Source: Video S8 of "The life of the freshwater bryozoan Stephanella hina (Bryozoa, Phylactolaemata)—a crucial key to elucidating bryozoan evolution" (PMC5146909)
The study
The authors collected colonies of this freshwater bryozoan from wooden substrates in ponds in Japan and filmed living specimens in the laboratory, to document behaviour, colony form and the anatomy of the individual animals (zooids).

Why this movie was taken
The animals are transparent, so internal structures can be watched in life. This is a single close-up view into the body cavity of a zooid, filmed in colour with a Nikon J1 camera on a Nikon SMZ 1500 stereomicroscope. No stain or fluorescent marker is mentioned; the colours are those of the living tissue and gut contents. The yellowish body at left is the caecum, part of the digestive tract. The dark, roundish bodies are anlagen of floatoblasts (free-floating dormant stages), which are carried on the funiculus, a cord running from the caecum to the body wall; its attachment site is towards the right. No experimental treatment is stated for this clip. Frame interval, clock and scale are not given.

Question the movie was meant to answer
What does the body cavity of a living zooid contain, how do its contents differ in appearance and position, and what, if anything, moves?

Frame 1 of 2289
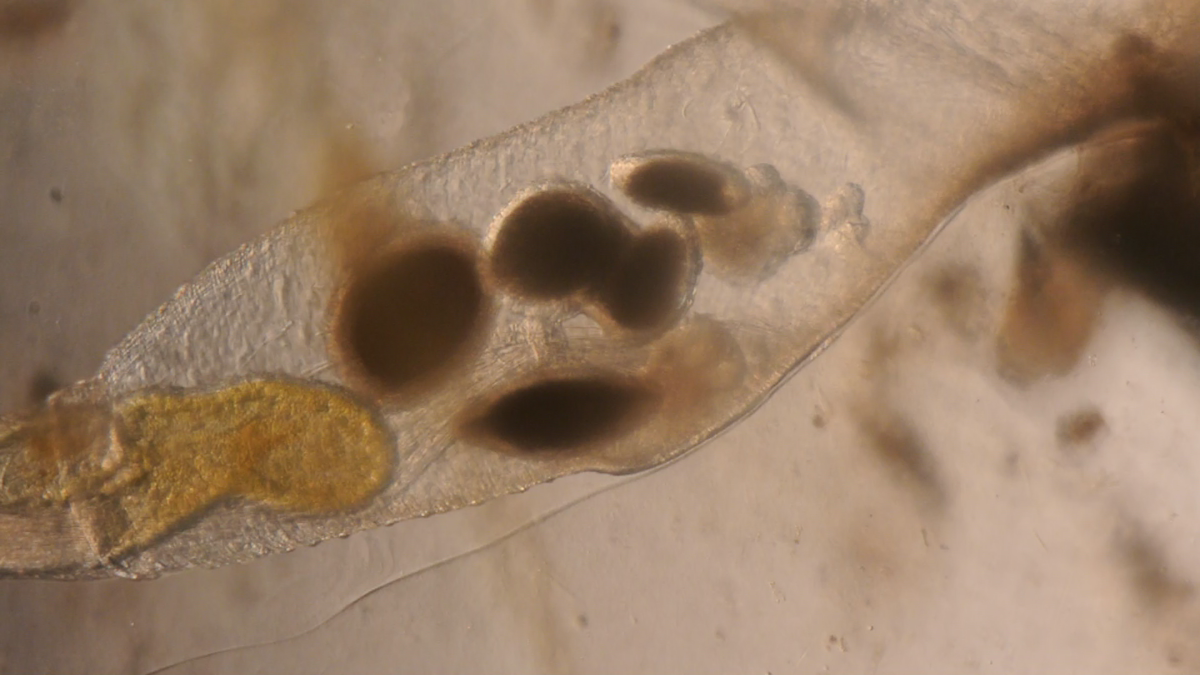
Inside this transparent zooid, a feeding animal is also making dormant offspring. The body wall encloses a fluid-filled coelom into which the stomach's blind end, the caecum, hangs. The funiculus ties the caecum to the basal body wall; in this species it is a thin peritoneal cord whose epithelium wraps each statoblast anlage, and no muscle was detected in it (PMC7654017). The retractor muscle also starts on the basal wall and reaches the foregut, cardia and caecum (PMC7654017), so it can pull the gut toward the attachment side. Cilia on the coelom lining of phylactolaemates usually stir the fluid.

Here the caecum is yellow, from its tissue and gut contents, and the zooid holds several anlagen at apparently different stages. Those nearer the caecum are large and opaque, probably from dense yolk and perhaps early capsule, with a paler rim that may be the enveloping epithelium. Toward the attachment site lie translucent tan bodies and a small lobed cluster, probably younger. Round and spindle outlines may be similar discs seen face-on and edge-on. Fine strands between caecum and anlagen could be retractor muscle or funiculus. A few slender, curved threads lie apparently free in the coelom near the attachment; they may be coelomocytes. One frame cannot show whether anything is moving.

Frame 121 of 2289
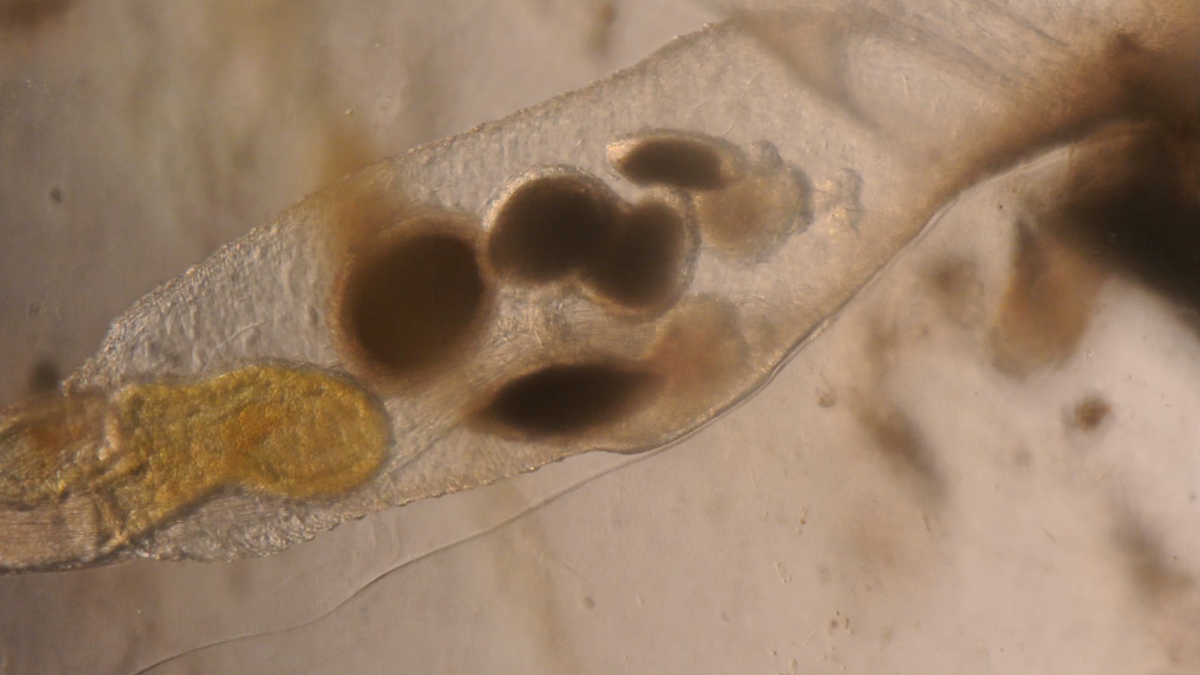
The zooid stirs its coelomic fluid while its gut and anlagen stay almost still. Slender, thread-like bodies turn and change place within a few frames in the open space between the upper spindle, the upper wall and the attachment, and others pass beside the caecum. Such flickering movement is strong in the coelom and absent from the water outside. The threads are probably coelomocytes; in the authors' other clips of this species coelomocytes circulate by ciliary beating. The cilia themselves are not resolved, so ciliary driving is an inference, and other free cells such as sperm are not excluded.

Late in the interval the caecum, anlagen and lower wall shift toward the upper wall, but debris outside shifts with them by a similar amount. This is therefore mostly movement of the preparation or colony and not flexing of this zooid. What remains is small: the caecum slips slightly away from the attachment side, and the pair's smaller member and upper spindle rise a little more than their neighbours.

The anlagen keep their order and near-constant spacing while the fluid moves around them, which suggests that the funiculus or surrounding tissue holds them. The notched pair changes outline slightly, as if tilting. No anlage visibly matures over this short span.

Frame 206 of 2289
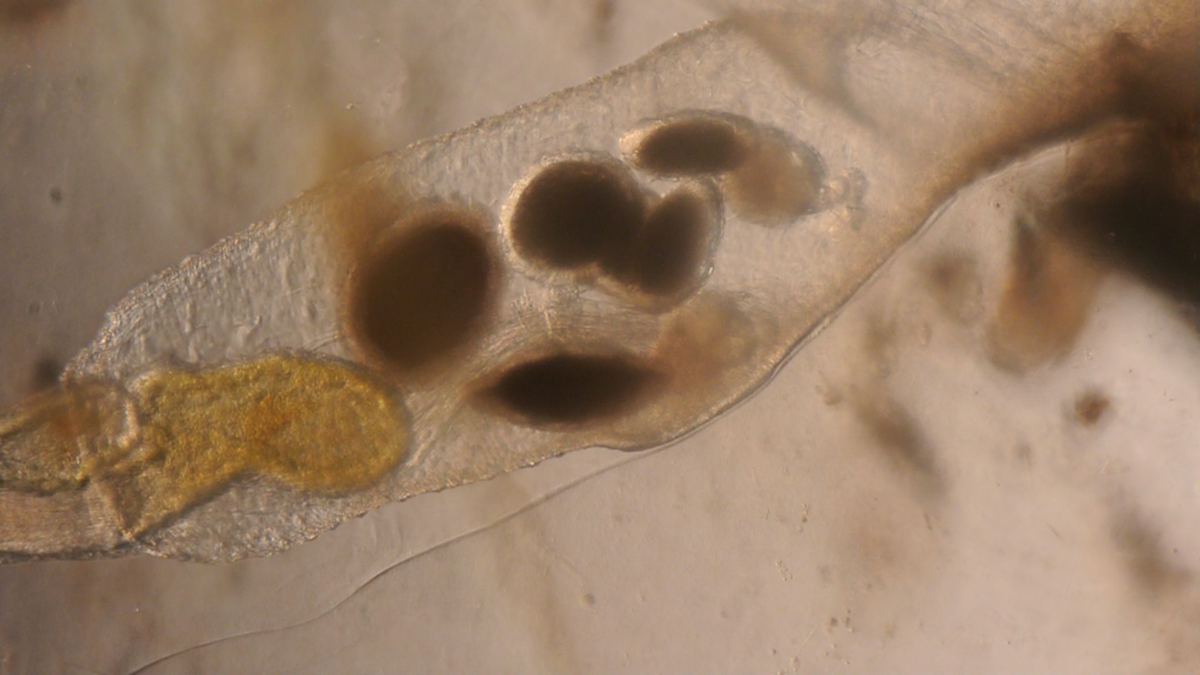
The zooid makes its first clear pull toward the attachment side. After a quiet spell, late in the interval the caecum advances by about a sixth of the large anlage's width, and the crease around its base advances with it, while the upper wall stays in place. The notched pair moves equally far and the upper spindle with its tan neighbour a little further, crowding the small strands near the attachment. Outside debris hardly moves along this axis. Because the caecum and the body wall at its base travel together, a slight contraction of the retractor muscle or shortening of the body wall would fit. The funiculus is unlikely to be the motor, since no muscle was detected in it in this species (PMC7654017); displaced coelomic fluid may carry the anlagen, and the pulling tissue itself is not resolved.

The near-constant spacing noted earlier no longer holds: a gap opens between the large anlage, which moves half as far, and the notched pair, while the lower spindle hardly moves. The anlagen therefore seem flexibly tethered rather than held as one rigid block. The pair's smaller member also narrows as it turns, which supports the idea that these are flattened bodies seen from different angles. Turning also probably explains why the lobed cluster is less distinct; no maturation is evident.

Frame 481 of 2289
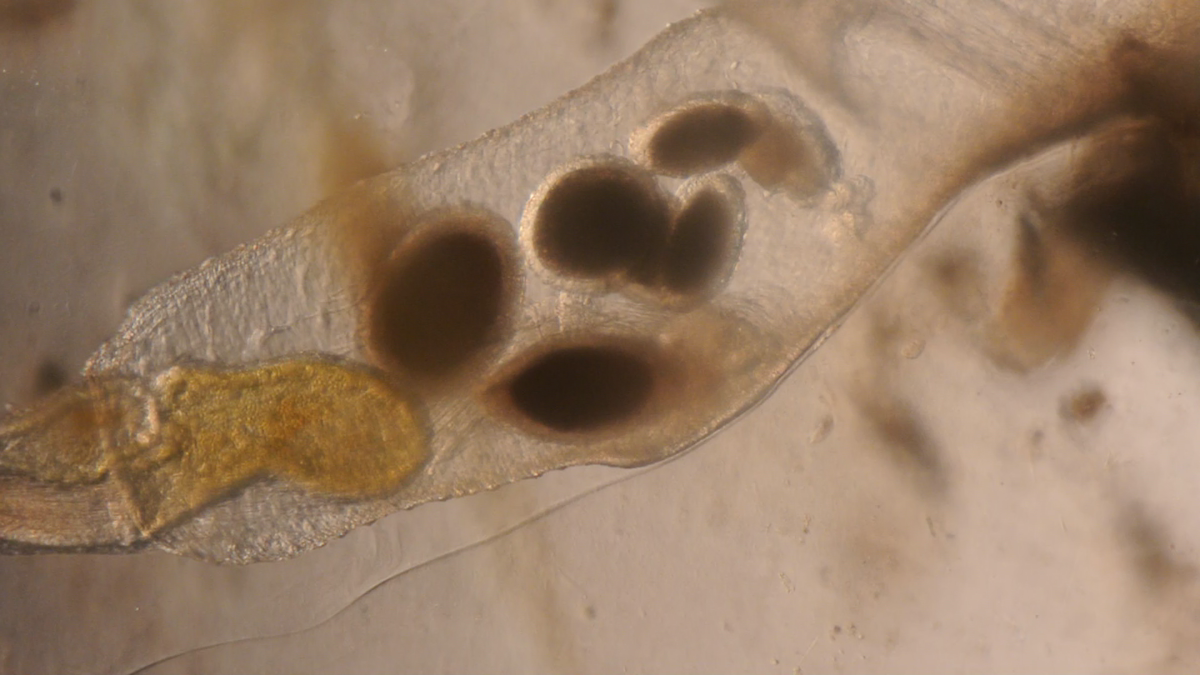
The zooid draws in along its long axis, and its floatoblast anlagen roll as they are carried along. The caecum, the anlagen and the body wall at the caecum end move toward the attachment side, while outside debris stays almost fixed. The movement is mostly slow but not uniform: a brief, slight slip back is followed by a somewhat faster advance in the first half, and then by a slow creep. This suggests sustained shortening by retractor or longitudinal body-wall muscle, with fluctuating tension, rather than a single twitch. The caecum keeps its shape, so the frames show no peristaltic wave.

The lower spindle broadens into an oval core within a tan, pointed envelope, mainly in the second half, when the zooid itself has nearly stopped advancing; its core goes from under half to more than half as wide as it is long. Meanwhile the pair's smaller member narrows. Such opposite changes are hard to explain by growth and strongly support flattened, lens-shaped bodies turning in different directions. The upper spindle tilts too, with its tan neighbour. The funiculus is therefore probably flexible, letting each anlage tilt separately as the surrounding space deforms. The envelope revealed around the lower core is probably the epithelium enclosing the yolk-rich mass.

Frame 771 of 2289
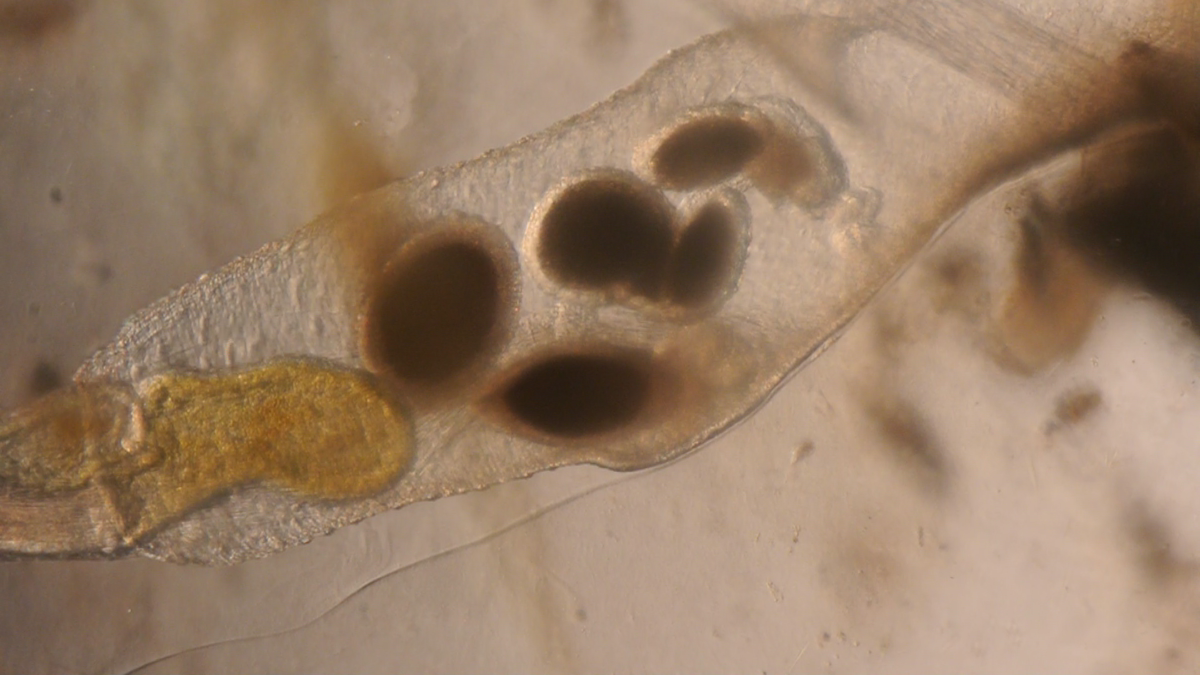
The zooid now slowly re-extends, partly reversing its earlier shortening. The caecum and the body wall at its end creep back away from the attachment side, mostly in the last quarter of the interval, while the upper wall sinks inward and the lower wall barely shifts, so the animal becomes slightly longer and slimmer. This suggests a hydrostatic body: in phylactolaemates the body-wall muscle works against the retractor, raising coelomic pressure and pushing the polypide out (PMC13171971). Relaxation of the retractor with some wall tone would fit, and fluid leaving toward the rest of the colony or a slight roll could contribute. Outside debris stays nearly fixed.

The anlagen do not follow the caecum as a unit. The large one moves back only slightly, whereas the notched pair and upper spindle sink with the wall and edge slightly toward the attachment site, widening the gaps. This supports a slack, flexible tether. The lower anlage's core keeps almost the same oval outline, narrowing only marginally, so it has not yet turned back. The caecum changes shape slightly but shows no travelling contraction.

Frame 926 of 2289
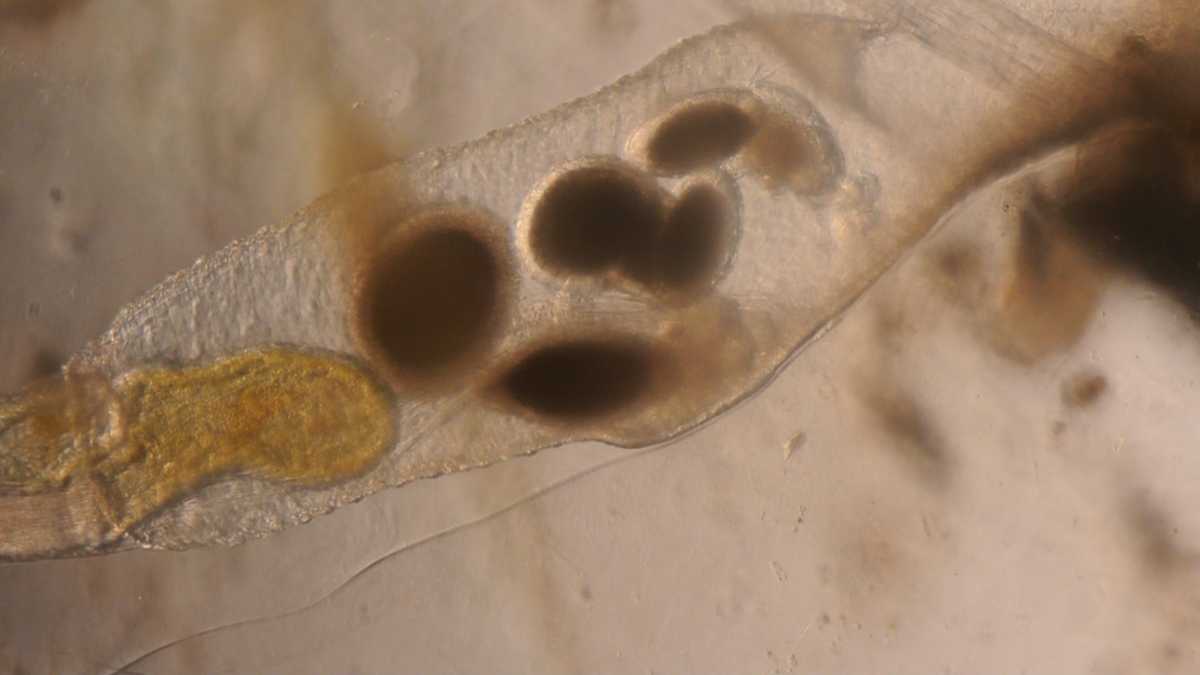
The zooid continues its slow extension, with a pause partway and no sudden twitch. The caecum and, more strongly, the body wall at its base withdraw from the attachment side. The lower wall rises slightly relative to the upper one, so the coelom narrows a little. This fits the hydrostatic explanation, with the retractor slackening while the body wall squeezes the coelom. The general rise of the zooid toward its upper side is shared by debris outside, so it is mostly movement of the preparation or colony and not swinging or rolling of the animal.

The anlagen follow unequally along the axis. The notched pair moves back toward the caecum, losing its previous small advance, while the large anlage, upper spindle and lower anlage move less. This further supports flexible tethering. The lower anlage's core becomes narrower and more spindle-like again, so its earlier broadening was at least partly reversible turning, not growth. The pair's smaller member gradually looks broader and overlaps its partner more, most simply because it is turning, with some focus change. The caecum keeps its waisted form without a travelling contraction, so its movement is probably passive.

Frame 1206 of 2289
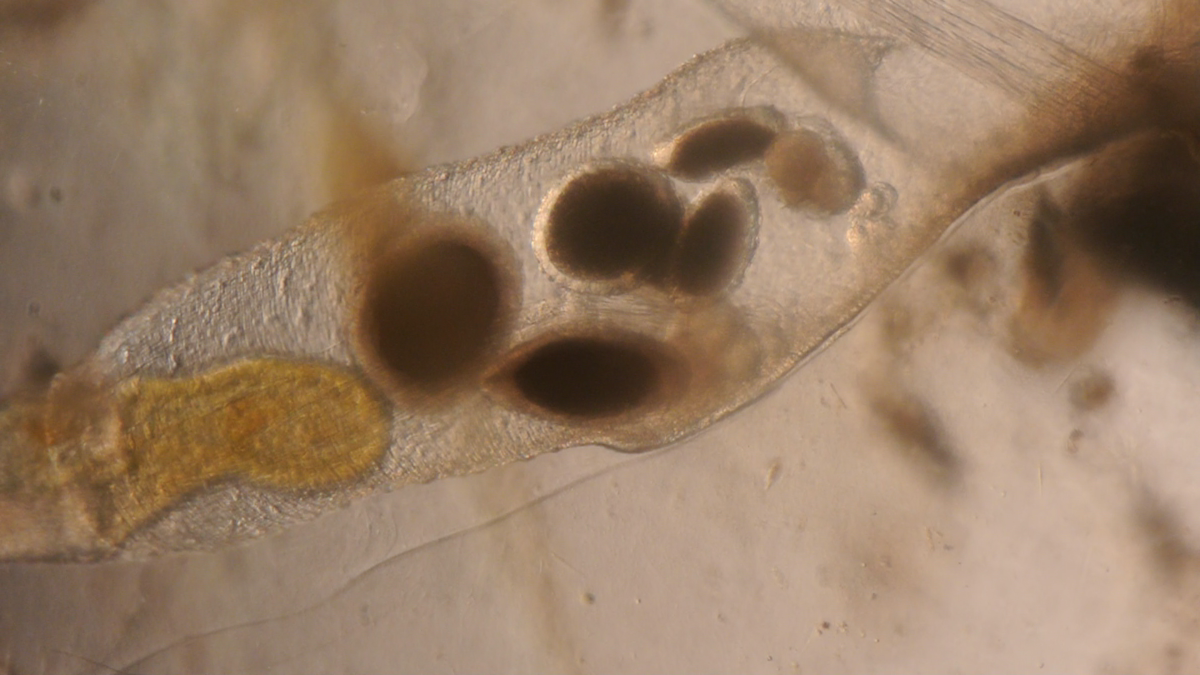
The zooid's slow extension runs on for most of this interval and then gives way to a clear pull toward the attachment side. The caecum and the crease around its base withdraw considerably until about frame 1125. Within some 50 frames they then move forward again by about a tenth of the large anlage's width, with the notched pair and upper spindle travelling slightly further, and little of this is lost by the end. All parts start together, as expected if the retractor or longitudinal body-wall muscle contracts; a muscular funiculus is unlikely in this species (PMC7654017). About a quarter of the way through, the whole view including outside debris jumps, which is not this animal's contraction. The upper wall sinks inward, so the coelom stays slim.

The upper anlagen turn most. The spindle becomes thinner, and the pair's smaller member narrows again, reversing its earlier broadening, while the lower anlage barely turns. The spindle's tan neighbour emerges as a round core inside a clear envelope, helped by a focus change. It thus shares the darker anlagen's layout, which suggests a less yolk-filled, younger stage rather than a different organ. The lobed cluster beside it is also distinct again, so its earlier fading was not a loss.

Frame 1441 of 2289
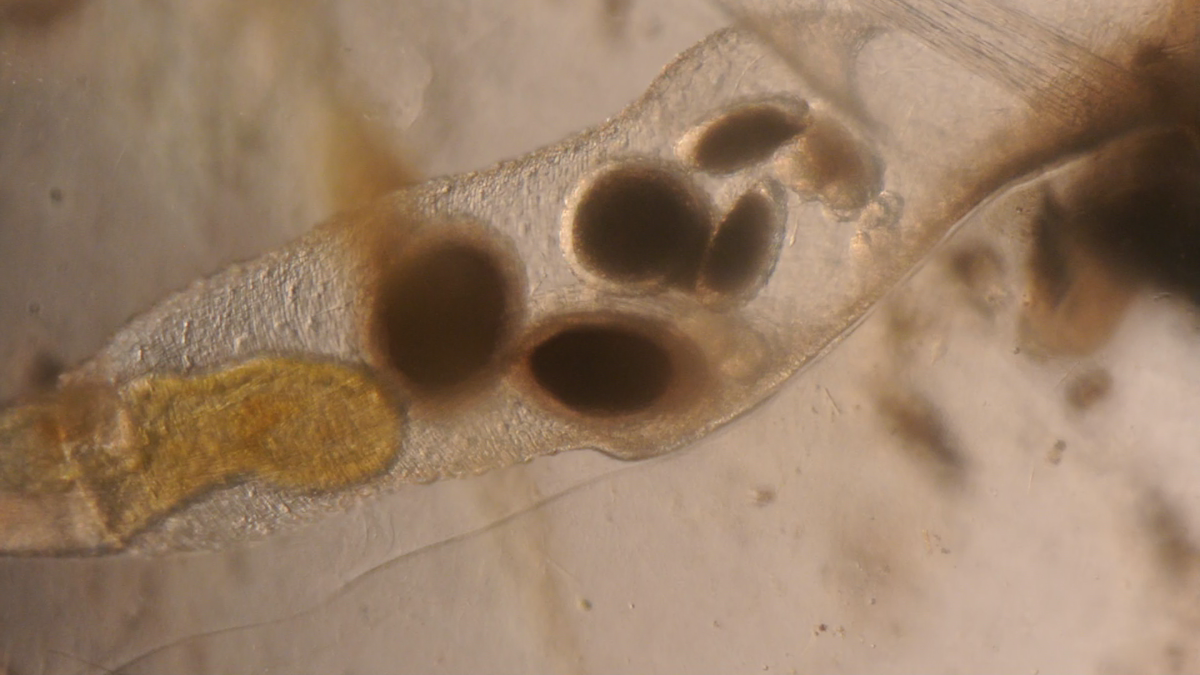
The zooid repeats its earlier cycle, now more strongly: a slow slackening, then a pull about four times as fast toward the attachment side. The caecum and the crease at its base withdraw until about frame 1377, while the pair and upper spindle slip back only about half as far or less. In the pull that follows, the crease, notched pair and upper spindle all travel about a quarter of the large anlage's width, the caecum's tip slightly less and the large anlage least. The caecum end starts at least as early as the rest. The pull therefore acts along the whole zooid and not only near the attachment; retractor contraction or longitudinal body-wall shortening fits. Because the anlagen slip back less than the gut between pulls, they gain ground toward the attachment, and the gap between pair and large anlage widens. A slack, looping funiculus would allow this.

Meanwhile the upper wall near the attachment bulges outward beside a new indentation, as expected if shortening displaces coelomic fluid. The lower anlage's core broadens again within its rounder envelope, repeating the turning seen before. The tan neighbour loses its round outline and looks creased, probably by tilting or being squeezed; its softness would suit a young stage without a stiff capsule. The caecum shows no peristaltic wave.

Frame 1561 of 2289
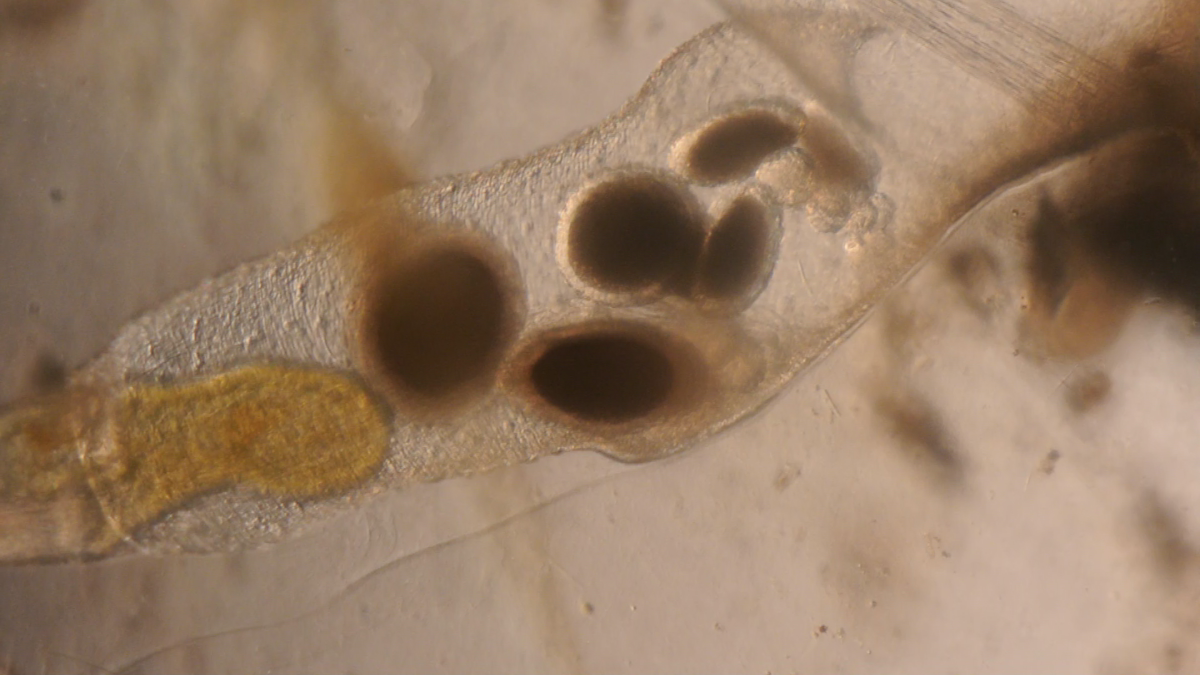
The zooid finishes its pull and then re-extends, mostly from the caecum end. The whole chain first edges a little further toward the attachment; from about frame 1477 the caecum and the body-wall crease around its base draw steadily back. The caecum keeps its waisted shape, so it is probably being carried rather than contracting. A dip of everything toward the lower wall near the end is largely shared by outside debris and so is mostly movement of the preparation or colony.

The retreat fades along the chain: the crease and caecum move most, the notched pair somewhat less, and the large anlage, upper spindle and lower anlage about half as far as the caecum. Slackening of the retractor while the body wall presses on the coelom would fit, with the anlagen following only through a loose funiculus and the fluid.

Slender threads, probably coelomocytes, change position beside the pair's smaller member, so the coelomic fluid is still being stirred. The tan neighbour narrows from a creased body to a slim spindle, most simply by tilting edge-on like the older anlagen, which uncovers the lobed cluster beside it. The lower core, after broadening a little more early on, flattens slightly again.

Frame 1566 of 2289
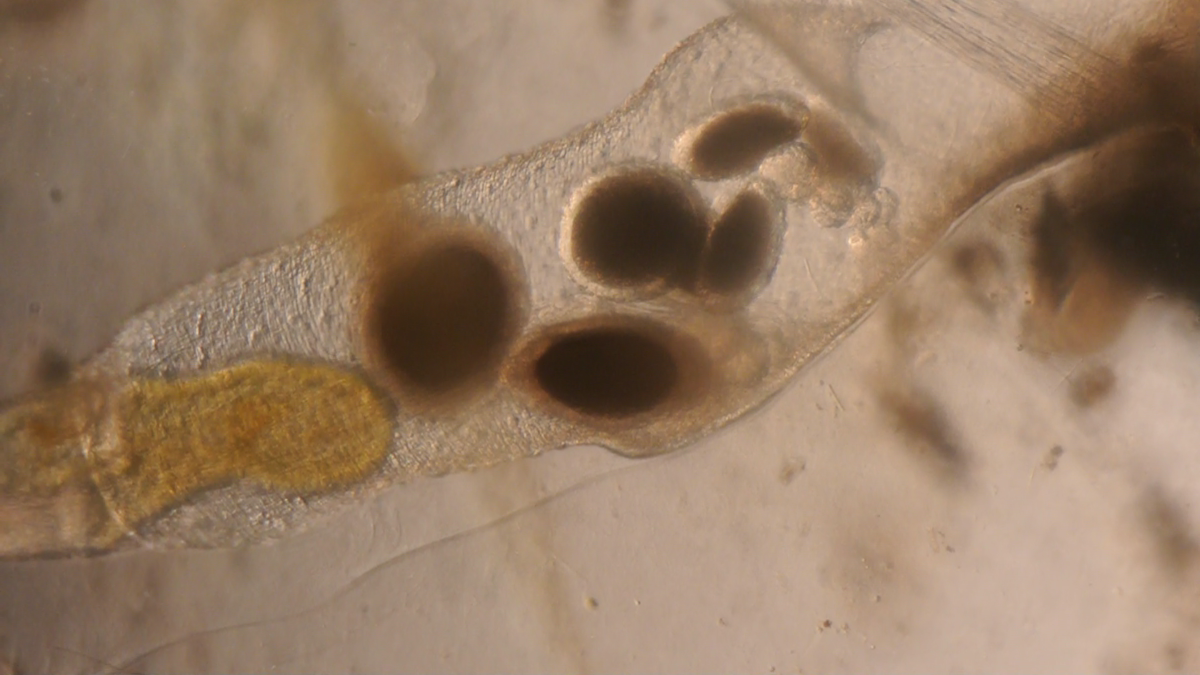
The zooid shows no clear contraction or re-extension over these few frames. The caecum, body wall and all the anlagen shift together toward the upper wall and slightly toward the attachment side within the first few frames. Debris outside the animal moves with them by a similar amount, so the cause is probably a jolt of the preparation or a movement of the colony's support, rather than muscle acting inside this zooid.

The anlagen keep almost the same spacing and outlines. The uneven travel and turning seen when the zooid itself deforms are essentially absent, which is consistent with those earlier changes being internal.

The caecum keeps its waist, blunt tip and darker core, so the gut wall shows no contraction here.

